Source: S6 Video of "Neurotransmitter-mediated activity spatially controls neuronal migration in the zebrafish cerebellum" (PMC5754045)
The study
The authors film live zebrafish embryos to test whether membrane polarization and neurotransmitters affect the migration of tegmental hindbrain nuclei neurons (THNs), which arise at the upper rhombic lip of the developing cerebellum.

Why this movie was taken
It is a long-term optogenetic test. THNs express SwiChR-YFP, a mutated channelrhodopsin that passes anions and hyperpolarizes cells under blue light, driven through the atoh1a Gal4/UAS system. Two embryos, recorded separately, are shown side by side. Left, magenta: THNs expressing SwiChR without channel activation. Right, cyan: THNs expressing SwiChR with blue light activation; the text gives activation every 10 min. Both colours are false colours marking SwiChR-expressing cells, not channel activity. Transmitted light is overlaid in grey. Embryos were mounted on their side and imaged by confocal microscopy. The printed clock runs from 28 to 58 hours post fertilization (hpf) over 182 frames, roughly 10 min per frame if evenly spaced. Scale bar 50 µm. No anatomical structures are labelled in the frames.

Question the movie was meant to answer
Does prolonged SwiChR activation change THN movement or their arrangement over time, compared with no activation?

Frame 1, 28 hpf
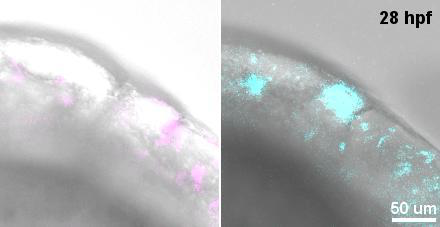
The system is the young zebrafish cerebellum, where atoh1a-expressing progenitors of the upper rhombic lip, the dorsal germinal edge of the anterior hindbrain, give rise to THNs. From other work, these neurons cross the cerebellum to the midbrain-hindbrain boundary, then follow it ventrally and settle as clusters; most migrate after 28 hpf, though a few reach the boundary by 24 hpf (PMC6132429). Moving neurons must coordinate adhesion, cytoskeleton and calcium signals, and membrane potential could tune these by gating voltage-dependent calcium entry. SwiChR tests this: blue light opens its anion conductance, intended to hyperpolarize the THNs. The direction depends on internal chloride, though: the chloride extruder KCC2 becomes weakly detectable only once THNs reach the ventral boundary, and the authors propose that younger THNs are still loaded with chloride by NKCC1 (PMC6132429).

At 28 hpf no substantial ventral cluster is visible in either embryo. In the embryo assigned to activation, a dense SwiChR-YFP cluster sits dorsally, just in front of a tissue cleft. In the unactivated embryo, label can be read only along the back edge of what is probably the cerebellar primordium, behind the notch I take as the midbrain-hindbrain boundary, because the transmitted light saturates over the primordium itself. Scattered cells further forward and back are probably other Gal4-expressing cells. Starting label cannot yet be compared between embryos, so each is best judged against its own later frames.

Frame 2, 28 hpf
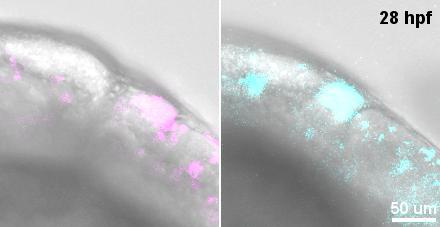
Neither THN population has clearly set off from the dorsal cerebellar primordium yet. The clock still reads 28 hpf, too short an interval for much displacement at the expected pace of neuronal migration. With less saturated transmitted light, the unactivated embryo shows a dense SwiChR-YFP cluster just behind the presumed midbrain-hindbrain boundary, with smaller groups trailing below and behind it. Bright light had hidden most of these cells, so their apparent gain is not new expression or arrival of cells.

In the embryo assigned to activation, the cluster stays against the tissue cleft at its rear, and its slightly broader front edge is too small a change to call migration. The two embryos therefore start alike, each with a compact dorsal pool and no substantial ventral cluster. Any effect of SwiChR activation on movement cannot yet be judged.

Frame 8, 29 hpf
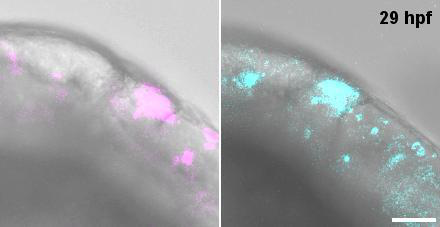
The earliest sign of THNs loosening from the dorsal pool is small and shows only in the embryo assigned to activation. Over roughly an hour, a rounded SwiChR-YFP cell or tight cell group emerged at the forward, ventral edge of its cluster, stood almost apart, and by 29 hpf still sits against the edge. It is probably an early emigrant extending forward, but a cell rounding to divide or shifting in depth could look similar. The compact labelled cell that became distinct deeper down has no visible path from the cluster, so it is not evidence of ventral migration.

In the unactivated embryo, the main cluster keeps its place behind the presumed midbrain-hindbrain boundary, with dimmer cells at its front as before. Both pools also shift slightly along with surrounding tissue, which is embryo drift or growth rather than neuronal migration. One emerging cell cannot show that SwiChR speeds departure, though activation has not obviously prevented it here.

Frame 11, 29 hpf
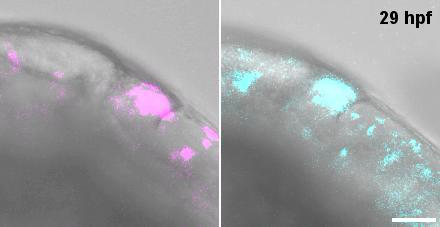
The unactivated pool gives a weak hint of forward spread. Over about half an hour, SwiChR-YFP signal extends roughly 10 µm, about one cell diameter, from the cluster's upper front edge toward the dimmer cells near the presumed midbrain-hindbrain boundary, while its rear stays in place. This is the direction expected for THNs leaving the rhombic lip, probably one or a few cells advancing just beneath the surface. Cells brightening or shifting in depth could look the same, and the steadily dimming transmitted light still uncovers label here, so the extension may be only partly real.

In the activated embryo, the cell at the forward, ventral edge no longer stands out and the pool has a smooth, compact outline. That weakens my reading of it as an early emigrant; it may have rejoined the cluster or changed depth.

A tissue cleft is now clearer at the control cluster's rear too, supporting a matching origin in both embryos. Neither has a ventral cluster, so a SwiChR effect cannot yet be judged.

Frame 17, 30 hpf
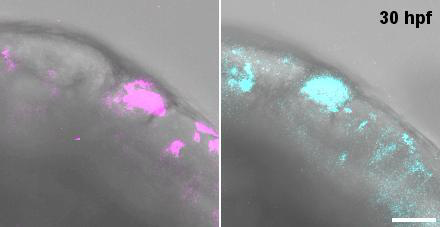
Both THN pools remain coherent in the dorsal cerebellar primordium, and most of their movement is carried by surrounding tissue. In the unactivated embryo, the SwiChR-YFP cluster shifts forward about 10 µm, but the cleft at its rear and the labelled hindbrain cells behind it shift by a similar amount. This is probably growth or embryo drift. The forward spread I suggested earlier has not clearly continued, so it is weaker evidence for departing neurons.

In the activated embryo, the pool also moves with its neighbours, but its front advances slightly more than its rear, and it becomes an oval lengthened along the brain surface. The net gain is only about 5 µm, less than one cell diameter. THNs could be starting to push forward while still adhering to one another, but tissue reshaping or tilt would look the same.

No ventral stream or cluster has formed in either embryo, so SwiChR activation shows no interpretable effect yet.

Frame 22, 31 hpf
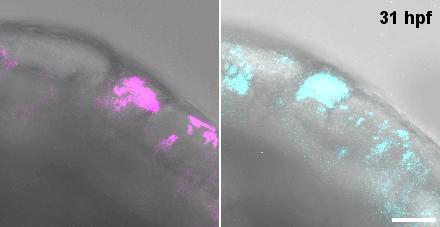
Both THN pools are still cohesive and change shape more than they migrate. In the unactivated embryo, the SwiChR-YFP cluster moves forward about 8 µm while the hindbrain cells behind it shift by about 10 µm, so most of this is again tissue growth or drift. The rear of the pool gains on its front, so the pool shortens slightly rather than stretching. Its front grows uneven: an upper lobe and a dimmer, lower group of cells are now separated by a gap. THNs may be loosening their contacts there, although the gap is clear only at the end and slight depth changes could open it.

In the activated embryo, the rounded pool gradually becomes a dome with a flatter underside and a tapered forward, ventral corner. Its length along the brain surface does not increase, staying at about 50-60 µm, so the lengthening I saw at 30 hpf has not continued. This looks more like reshaping of the whole pool with its tissue than cells pushing forward.

Neither embryo has a ventral stream, so activation has neither clearly blocked nor hastened departure.

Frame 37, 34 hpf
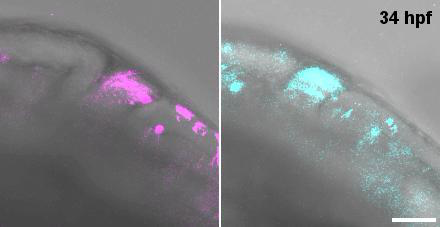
THNs still travel mainly with the growing brain in both embryos, and little forward spread can be separated from it. In the unactivated embryo, the front of the SwiChR-YFP pool advances about 14 µm over three hours, but its rear moves about 11 µm, and the cleft behind it shifts by a similar amount. The pool therefore lengthens by only a few micrometres, to about 60 µm, while thinning into a tapered streak with a grainy, dimmer front. The front gains roughly 5-8 µm on the presumed midbrain-hindbrain boundary, as expected if a few cells are advancing in a loose file, though tissue folding could do the same. The gap between its lobes has filled in, so my reading of loosening contacts there no longer holds.

The activated pool also lengthens by only a few micrometres. A dim fringe appears at its forward, ventral edge, and a darker seam begins to separate a thin lower layer from the bulk of the dome. Cells may be arranging into layers, or the optical plane may be crossing a fold; hyperpolarization has no visible effect yet.

A separate hindbrain cell in the control changes from elongated to round, perhaps before division. Neither embryo has a ventral cluster.

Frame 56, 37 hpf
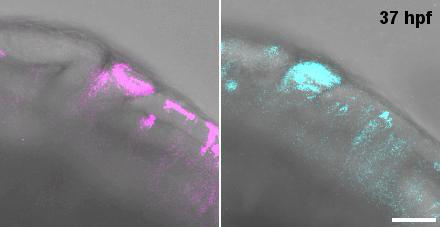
THNs in the unactivated embryo now appear to be turning ventrally, the second leg of their expected route. The dim SwiChR-YFP front has become a tapered stream that leaves the dense pool and bends down along the back of the presumed midbrain-hindbrain boundary. Its tip advances about 13 µm over three hours, of which the boundary itself carries about 5 µm, while the pool's rear moves only about 4 µm. Pool and stream together thus lengthen from about 61 to 69 µm, the first clear stretch beyond drift. Neurons are probably leaving in a loose file while others remain near the rhombic lip, though single cells cannot be followed.

The activated pool keeps its length, near 59 µm, with only a faint fringe at its forward, ventral edge. Its dome is now split by a dark seam into a dense upper layer and a thin lower one, so labelled cells are rearranging within the pool, or sit in separate sheets, without streaming out. This is the first divergence in the direction expected if hyperpolarization slows migration, but differences in stage, tilt or label between two embryos could also produce it.

Behind the control pool, labelled hindbrain cells shift forward and line up into a strip. The rounded cell becomes irregular again without two clear daughters, so division remains unproven.

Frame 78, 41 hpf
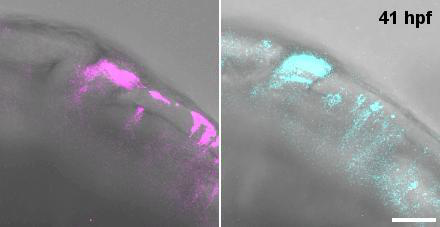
THNs in the unactivated embryo keep feeding from the dorsal pool into the forward route. The dense SwiChR-YFP pool and the dimmer stream merge by about 38-39 hpf into one arch, with stronger signal at its front, as expected if more neurons move up behind the first leavers, though brighter expression could contribute. The pool's rear, its front and the hindbrain cells behind it all move forward by roughly 10-17 µm, so much of the displacement is tissue growth or drift. The stream still bends ventrally but gains little depth, so the turn has not yet produced a ventral cluster.

The activated pool also moves largely with its neighbours and stays about 55-60 µm long against 72 µm in the control. Its dome remains two-layered, and faint signal lies ahead of its forward, ventral corner, probably a few leaving cells. The divergence persists, but activation looks more like slowed than blocked departure.

Behind the control pool, the labelled strip shrinks to a short spindle-shaped patch, and by 41 hpf a fine thread spans the gap between it and the pool's rear, perhaps a cell process linking them. The formerly rounded cell below elongates obliquely, further weakening the division reading.

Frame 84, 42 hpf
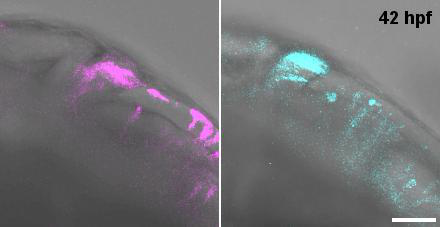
Neither THN population makes a clear migratory advance over this hour. The activated pool keeps the two-layered dome it has had since about 34-37 hpf: a dense upper layer and a thinner, grainier lower one, separated by a dark seam. The seam looks starker at 42 hpf mainly because the transmitted light is dimmer, and rises and falls with it from frame to frame; any real widening is slight. Lower cells could be loosening from the main pool toward the forward, ventral side, where the fringe persists, but the layers could equally be two sheets of labelled cells within the folded cerebellar plate. The pool shifts forward about 5 µm, roughly as its surroundings do.

In the unactivated embryo, the arch and its ventral bend hold their position without deepening, so departure is probably slow or hidden by cells replacing one another along the stream. The difference between embryos persists but does not grow.

Behind the activated pool, a diffuse labelled hindbrain cell or group becomes compact, perhaps by rounding or coming into focus; no division is visible.

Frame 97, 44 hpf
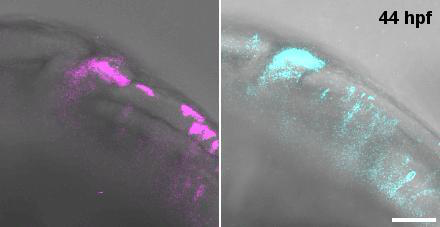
THNs in the unactivated embryo hold their place in the ventral stream while the dorsal pool shortens behind them. Over about two hours the front of the SwiChR-YFP stream moves forward only about 5 µm, as much as the presumed midbrain-hindbrain boundary itself, so there is no net advance along the route. The pool's rear closes up by about 10 µm, cutting the combined length from about 72 to 66 µm, and the dense part narrows into an oblique bar. Neurons may be shifting from the rear of the pool toward the stream, but growth of the tissue behind could compress the pool too. The stream's faint deep part spreads without forming a separate ventral cluster.

In the activated embryo, the seam between the two layers is still present at 44 hpf, while the lower layer breaks up and becomes grainy. The forward, ventral fringe becomes somewhat broader and grainier, suggesting that a few neurons leave or extend processes, but most remain in the dome. This still fits slowed rather than blocked departure.

Behind the control pool, the hooked hindbrain group separates into two clumps as its bridge thins, probably through cells rearranging.

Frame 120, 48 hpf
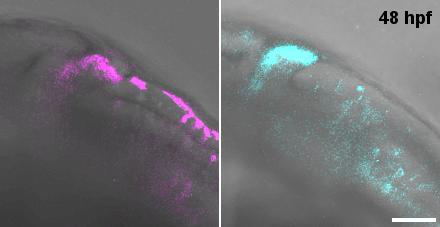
THNs in the activated embryo now seem to be forming a ventral stream of their own. By about 45-46 hpf the patchy SwiChR-YFP fringe at the pool's forward, ventral edge joins into a continuous tail that bends down behind the presumed midbrain-hindbrain boundary, resembling the control at about 37 hpf. The connected signal reaches roughly 10 µm deeper below the dome's surface than at 44 hpf, partly because a separate faint patch becomes linked to the tail, so neurons are probably filling in behind the first leavers. Over the same hours the lower layer fades and the seam in the dome disappears, as if its cells had joined the tail or changed depth. The dome moves forward about 12 µm, partly with its surroundings. Delayed rather than blocked departure fits, though a difference in stage between the embryos remains possible.

In the unactivated embryo, the dense pool shrinks, as expected if it is feeding the stream, but the deepest part of the stream fades and no ventral cluster appears. Weaker label or cells moving out of depth could explain that loss.

Behind the control pool, the two hindbrain clumps merge into a thin strip along the dorsal surface. Its forward end extends about 20 µm, more than its neighbours move, and short ventral projections appear; the cells may be spreading along the roof of the hindbrain.

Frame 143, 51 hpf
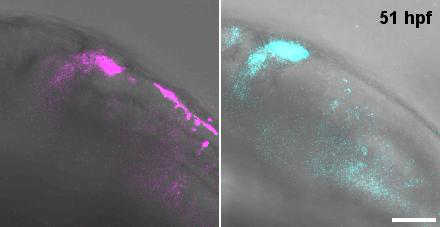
THNs in both embryos keep feeding their ventral streams, but still without forming a ventral cluster. In the activated embryo, the SwiChR-YFP tail reaches about 15-20 µm further forward, and its faint end lies roughly 10 µm deeper below the dome. The dome and the tissue around it also move forward by about 7-11 µm, so growth or drift carries much of the forward shift but not the gain in depth. This fits neurons moving down the route, supporting delayed rather than blocked departure, though the dense pool remains large. From about 48 hpf, cerebellar granule neurons begin leaving the same lip toward the same boundary (PMC2766073), so later leavers need not all be THNs.

In the unactivated embryo, the front of the dense pool becomes grainy and joins the dim stream, while the bright core at the rear keeps about the same size. This is expected if neurons disperse forward, although fading label could contribute.

Behind the control pool, the isolated labelled patch shrinks gradually and nearly disappears without visibly joining the pool, probably by losing signal or leaving the imaged depth. The strip thins, and its longest ventral projection narrows and is lost; retracting processes or rearranging cells would explain this better than cells leaving.

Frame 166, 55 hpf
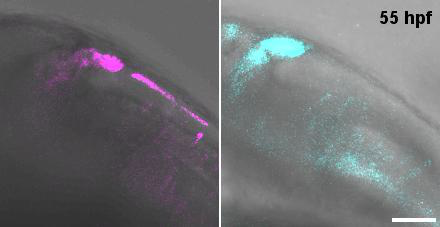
The THN streams change little over these four hours, while the dorsal hindbrain behind the control pool keeps remodelling. In the unactivated embryo, the dense core becomes compact and rounded without moving forward, and the ventral stream dims, especially at its deep end. Neurons may be moving on to other depths as the pool's supply falls, but fading SwiChR-YFP would look the same, and no ventral cluster appears.

In the activated embryo, the tail thickens near the pool but gains no clear depth, so neurons probably keep feeding in while most labelled cells remain in the large dome. The tail now lies close to the edge of the imaged field, so cells further along could be missed. This fits delayed or incomplete departure better than a complete block.

Behind the control pool, the labelled strip's front advances steadily by about 27 µm, against about 10 µm for the cell below it, nearly closing the gap to the core. The strip loses its last ventral projections, becomes thin and smooth, and breaks in the middle by about 54-55 hpf. It is probably a sheet of cells in the roof of the fourth ventricle: from other work, such a sheet, the tela choroidea, forms there from rhombic lip cells from about 29 hpf and is displaced forward along with the whole neural tube (PMC2525818).

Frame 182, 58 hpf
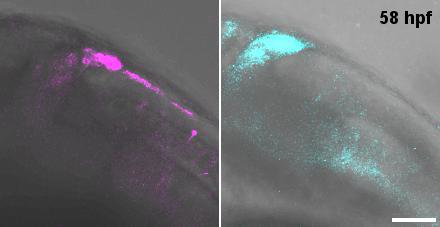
The activated embryo ends with most label still in the dorsal dome. Between dome and tail, the SwiChR-YFP signal thickens into a wedge, so neurons are probably still entering the route, but the deep end of the tail thins rather than advancing. Leaving cells may be stalling near the pool; fading label, movement out of depth, or cells passing out of the imaged field, whose edge the tail now nearly reaches, would look the same. Some dorsal cells may also be granule-neuron lineage, which leaves the lip from about 48 hpf (PMC2766073), rather than retained THNs.

In the unactivated embryo, a small compact SwiChR-YFP cell or group separates from the front of the dense core at about 56-57 hpf and stands clear of it by 58 hpf, the closest this movie comes to showing a departure. The dim, bent stream beyond it weakens. Comparing the two pools supports slower or incomplete departure under hyperpolarization, without proving it: neither embryo shows a clear ventral cluster, and label and stage may differ.

Behind the control pool, the front of the labelled strip moves forward about 10 µm, reaching the core's rear, while the break midway along it widens from roughly 15 to over 20 µm, probably as its cells stretch or separate. The isolated cell below repeatedly changes shape and ends round with a thin ventral process, showing active remodelling without division.

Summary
From other work, THNs leave the upper rhombic lip, cross to the midbrain-hindbrain boundary, then follow it ventrally and form clusters (PMC6132429). SwiChR is meant to hyperpolarize them, which could reduce voltage-dependent calcium entry. From 28 to 34 hpf, SwiChR-YFP cells formed compact dorsal pools in both embryos and moved mostly with the growing tissue. By 37 hpf the control pool had stretched to about 69 µm, with a dim stream bending ventrally, while the activated pool stayed near 59 µm, a two-layered dome with a faint fringe. The control stream then mostly kept pace with the boundary while its pool shrank. The activated pool gained a continuous tail at about 45-46 hpf, some eight to nine hours later, as its lower layer faded. At 58 hpf the control had a small core, one small group just separated from it, and a dim stream; the activated embryo kept a large dome joined to its tail by a broad wedge. Neither formed a clear ventral cluster, and individual neurons could not be followed.

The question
The movie answers partly. Under prolonged activation, THNs appear to leave later and less completely, but they are not blocked. The clearest evidence is 37 hpf, stream against dome; 45-48 hpf, when the activated embryo gains its tail; and 58 hpf, small core against large dome. The starting pools are broadly similar at 30 hpf. Speed is not established: single cells are unresolved, and growth or drift carries much of the displacement. The authors' companion four-hour recording, where single cells are marked, is reported to show slowing under SwiChR. The end comparison is weaker than it looks: total labelled area falls in the control but rises in the activated embryo, so fading or brightening label contributes, and the activated tail ends at the edge of the field. After about 48 hpf granule neurons also leave the lip (PMC2766073). With one embryo per condition, stage, tilt or light exposure could explain the divergence. No voltage was measured. KCC2 appears only weakly, in ventral THNs, and younger ones are proposed to keep NKCC1 (PMC6132429), so the channel could even depolarize cells near the lip.

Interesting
First, SwiChR-YFP cells scattered in the dorsal hindbrain of the activated embryo at 28-37 hpf give way to a deeper, diffuse band by 58 hpf. A fainter deep haze also appears in the control, so this is probably normal: other atoh1a-derived neurons moving ventrally or extending axons. Confidence is low to moderate. Photoconverting single dorsal cells and tracking them in 3D would test it.

Second, labelled hindbrain cells behind the control pool become a thin strip that reaches the pool and breaks midway from about 54 hpf. They are probably the roof of the fourth ventricle, where rhombic lip cells join a sheet called the tela choroidea from 29 hpf onward (PMC2525818); thin bright cells in a similar dorsal position appear in the authors' untreated GFP embryo. Membrane labels with roof markers would test this.

Third, activated THNs stay continuous with their tail at 58 hpf, while a group separates from the control core. Membrane potential might influence detachment as well as motility; rhombic lip granule neurons need Cadherin-2 for coherent chain migration (PMC2766073). Confidence is low, because brighter label could hide gaps. Sparse labelling with cadherin and calcium reporters, in replicated embryos with light-only controls, would test it.

